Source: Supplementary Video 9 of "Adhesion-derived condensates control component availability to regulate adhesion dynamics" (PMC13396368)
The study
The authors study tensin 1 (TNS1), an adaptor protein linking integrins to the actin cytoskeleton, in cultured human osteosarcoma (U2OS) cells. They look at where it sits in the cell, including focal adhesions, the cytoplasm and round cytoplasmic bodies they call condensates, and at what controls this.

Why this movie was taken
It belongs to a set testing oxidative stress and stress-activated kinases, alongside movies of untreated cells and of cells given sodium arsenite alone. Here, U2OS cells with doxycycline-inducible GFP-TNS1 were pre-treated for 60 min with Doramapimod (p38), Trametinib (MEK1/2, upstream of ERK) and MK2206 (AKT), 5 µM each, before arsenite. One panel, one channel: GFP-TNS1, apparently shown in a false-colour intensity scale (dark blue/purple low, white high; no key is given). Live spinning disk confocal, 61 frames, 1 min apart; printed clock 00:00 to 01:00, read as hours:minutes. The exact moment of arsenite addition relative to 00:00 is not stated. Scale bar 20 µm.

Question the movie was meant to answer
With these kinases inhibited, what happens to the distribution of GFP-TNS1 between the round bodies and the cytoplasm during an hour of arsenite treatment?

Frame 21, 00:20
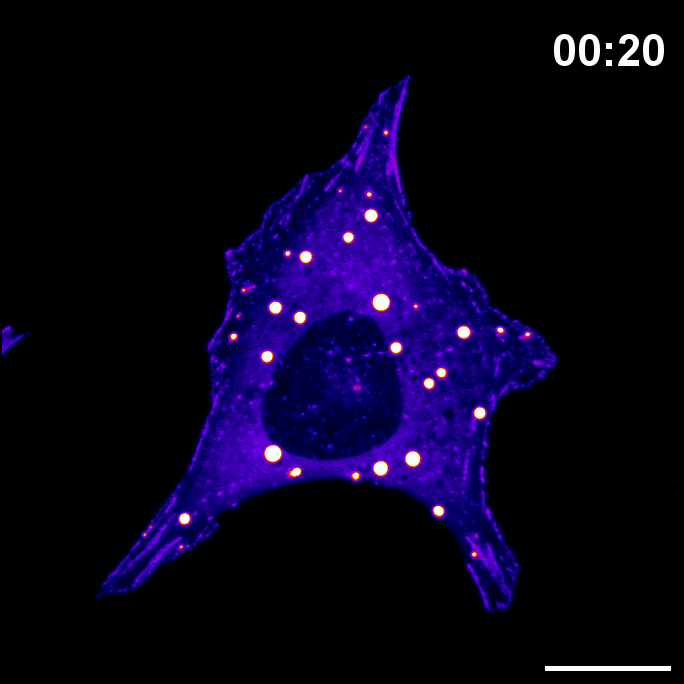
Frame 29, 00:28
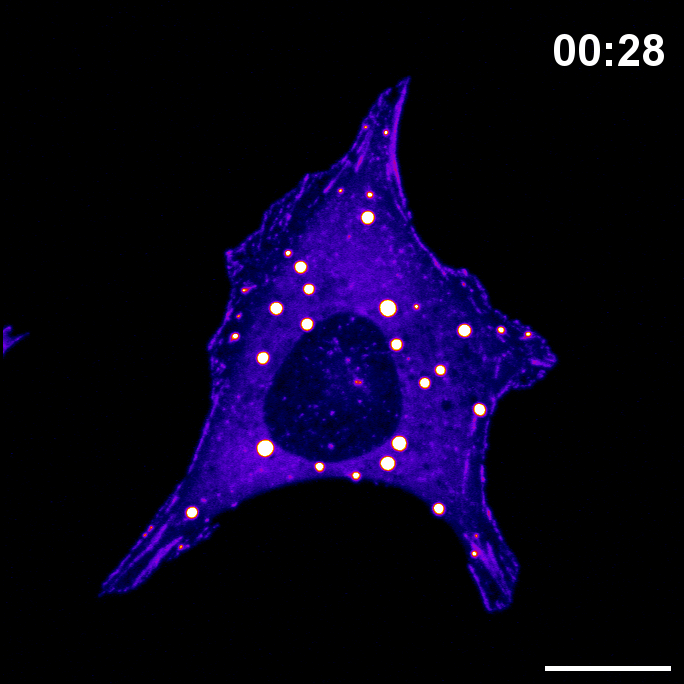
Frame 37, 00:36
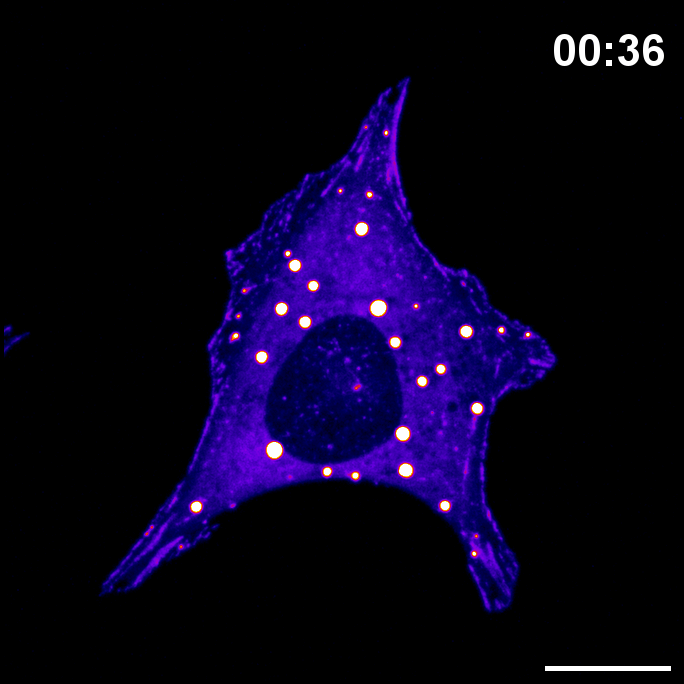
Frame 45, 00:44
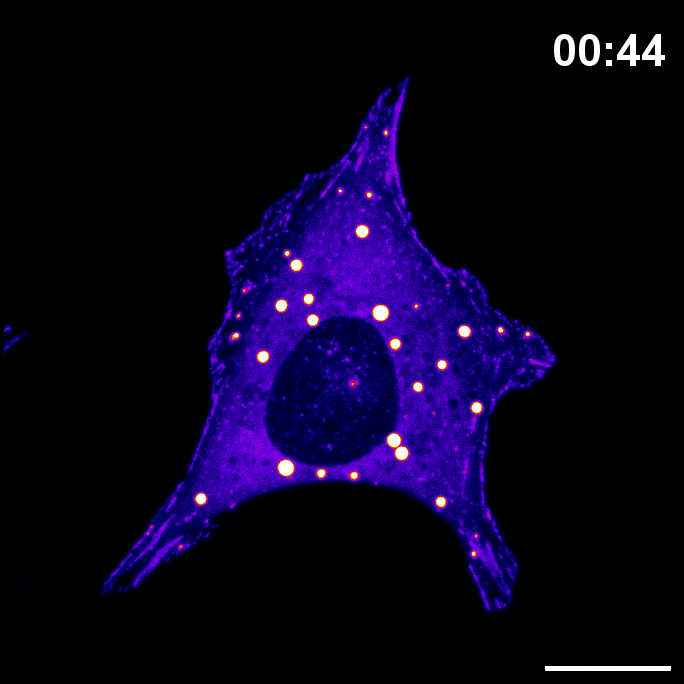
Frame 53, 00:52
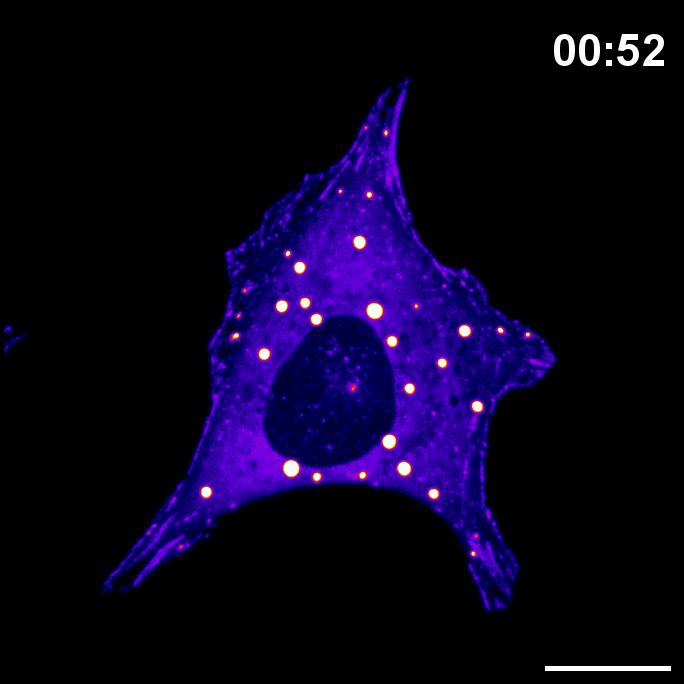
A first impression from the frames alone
Large condensates meet repeatedly and separate intact. The pair overlaps at 00:24, again at 00:30, touches at 00:32 and at 00:44-00:46, and approaches once more at 00:53, yet both remain round and similar in size. A simple liquid pair in true contact should usually coalesce, and one smaller body elsewhere in this cell apparently did by 00:15. Fusion may depend on size, interface or surface coat, or filaments may both bring the bodies together and keep them apart. Passing at different heights is the main alternative.

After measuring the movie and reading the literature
Droplets overlap and part; true contact unproven
In one cell, two large tensin-1 droplets met four times in an hour and did not merge; two of the four overlaps are too deep for side-by-side contact and probably show droplets at different heights, while the other two cannot be decided without depth data.

The test this claim needs, whether the two droplets share a height when they overlap, cannot be run: there is one channel, no z data, and a display clipped to white. What follows is one pair in one cell.

Seen: two tensin-1 droplets about 2 um across move in the cytoplasm between the nucleus and the concave lower edge. They meet four times: centres 1.52 um at 00:24, 2.02 at 00:26, 1.22 at 00:30 and 2.05-2.17 at 00:45-00:46. None of the 4 meetings ends in fusion. At 00:32 and 00:53 they are separate. Their size ratio stays near 1.06, and both shrink slowly, as unpaired droplets do.

Inferred: 2 of 4 meetings are too deep for undeformed spheres side by side, so one droplet probably lay above the other. Motion during acquisition may add to this: at 00:09 a lone small droplet shows a stepped outline of about twice its usual area. The other 2 meetings could be near misses or true contact.

Against this reading: the overlapped outlines are slightly fuller than two discs (hand arithmetic), and the 00:24 shape resembles a freshly joined pair in the paper's fusion movie that did merge. If the movie is a single optical section, two sharp discs far apart in height are unexpected. In the untreated control, one pair stays deeply overlapped for 16 frames, which chance passing explains poorly.

Fusion is possible here: one small droplet merged with a larger one at 00:15. In the untreated control, one pair joined and parted at frames 6-8, and another joined, parted, rejoined and became one body at frame 28. So parting after apparent contact is not confined to the drug-treated cell; whether its frequency differs was not measured. Rounding time after fusion varied from 1-2 to about 4 min, so lack of slow rounding is weak evidence. Cause, filaments, attraction and interfacial barriers are untested.

The source paper reports fusion and fission (Fig. 1) and shows this experiment only as endpoints and a kymograph (Fig. 6E); I found no comment on meetings without fusion. The nearest other paper opened, on tensin-3 droplets, reports fusion on contact; another reports crowding slowing coalescence.

Verdict: overlaps and intact separation confirmed for one pair; non-fusion after true contact cannot be told. Different heights or near misses are the best reading (about 60%), true contact about 25%. Fast z-stacks with unclipped intensity would settle it.

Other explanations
A. True contact with delayed drainage or an interfacial barrier, about 25%. For: f27 and f46-47 at contact distance; Video 7 pair near (391,328) overlapped in f46-61 without rounding; Video 7 lower-left pair joined at f24, apart at f25, joined at f26-27, fused by f28 (104 + 118 px to 152 px). Against: 2 of 4 meetings are too deep for undeformed in-plane contact; rim clipping can fake a bridge.
B. Partial fusion then fission, about 12%. For: fission is reported (Video 2, Fig. 1D), and overlap outlines are fuller than two discs. Against: constant size ratio and separate rounded bodies a minute later.
C. A size limit on fusion, about 2%. Against: a smaller pair parts too (f1-7), and Video 7 bodies of 104 and 118 px fuse. No large-large fusion was counted here, so it is not excluded.
D. Caused by inhibitors or arsenite, about 1%. Against: 1 untreated cell (Video 7) does the same; frequencies were not compared.
Filaments or attraction bringing the pair together: untested.

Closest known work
Nearest, opened: PMC13396368 (source): same droplets fuse and split; meetings without fusion not discussed in the passages read.
PMC12637021 (passages opened): tensin3 droplets in NIH3T3 fuse on contact; no failed fusion in the passages read.
PMC10541124 (passages opened): crowding slows coalescence of synthetic droplets through mobility; not parting after contact.
Not opened, search listing only: PMC11788481 (kinetic arrest, simulation), PMC8316449 (surfactant clients, simulation), PMC8758715 (interfacial clusters).
Left as new: only an untested hint that tensin-1 droplets may dock without merging; non-coalescence itself is a known idea.

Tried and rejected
Sum versus maximum overlap models do not differ, because interiors are clipped. Material transfer: none seen, size ratio constant. Treatment-only effect: not needed, given 1 untreated cell. A time-shift test for attraction was run, but its output was cut off; it counts as not done. Video 2 values after f43 were cut too. Video 8 was segmented only, with truncated output. Whether Video 2 fission is itself vertical overlap was not tested. My first draft said the overlaps lack a filled neck; I withdraw that, since the outlines are slightly fuller than two discs.

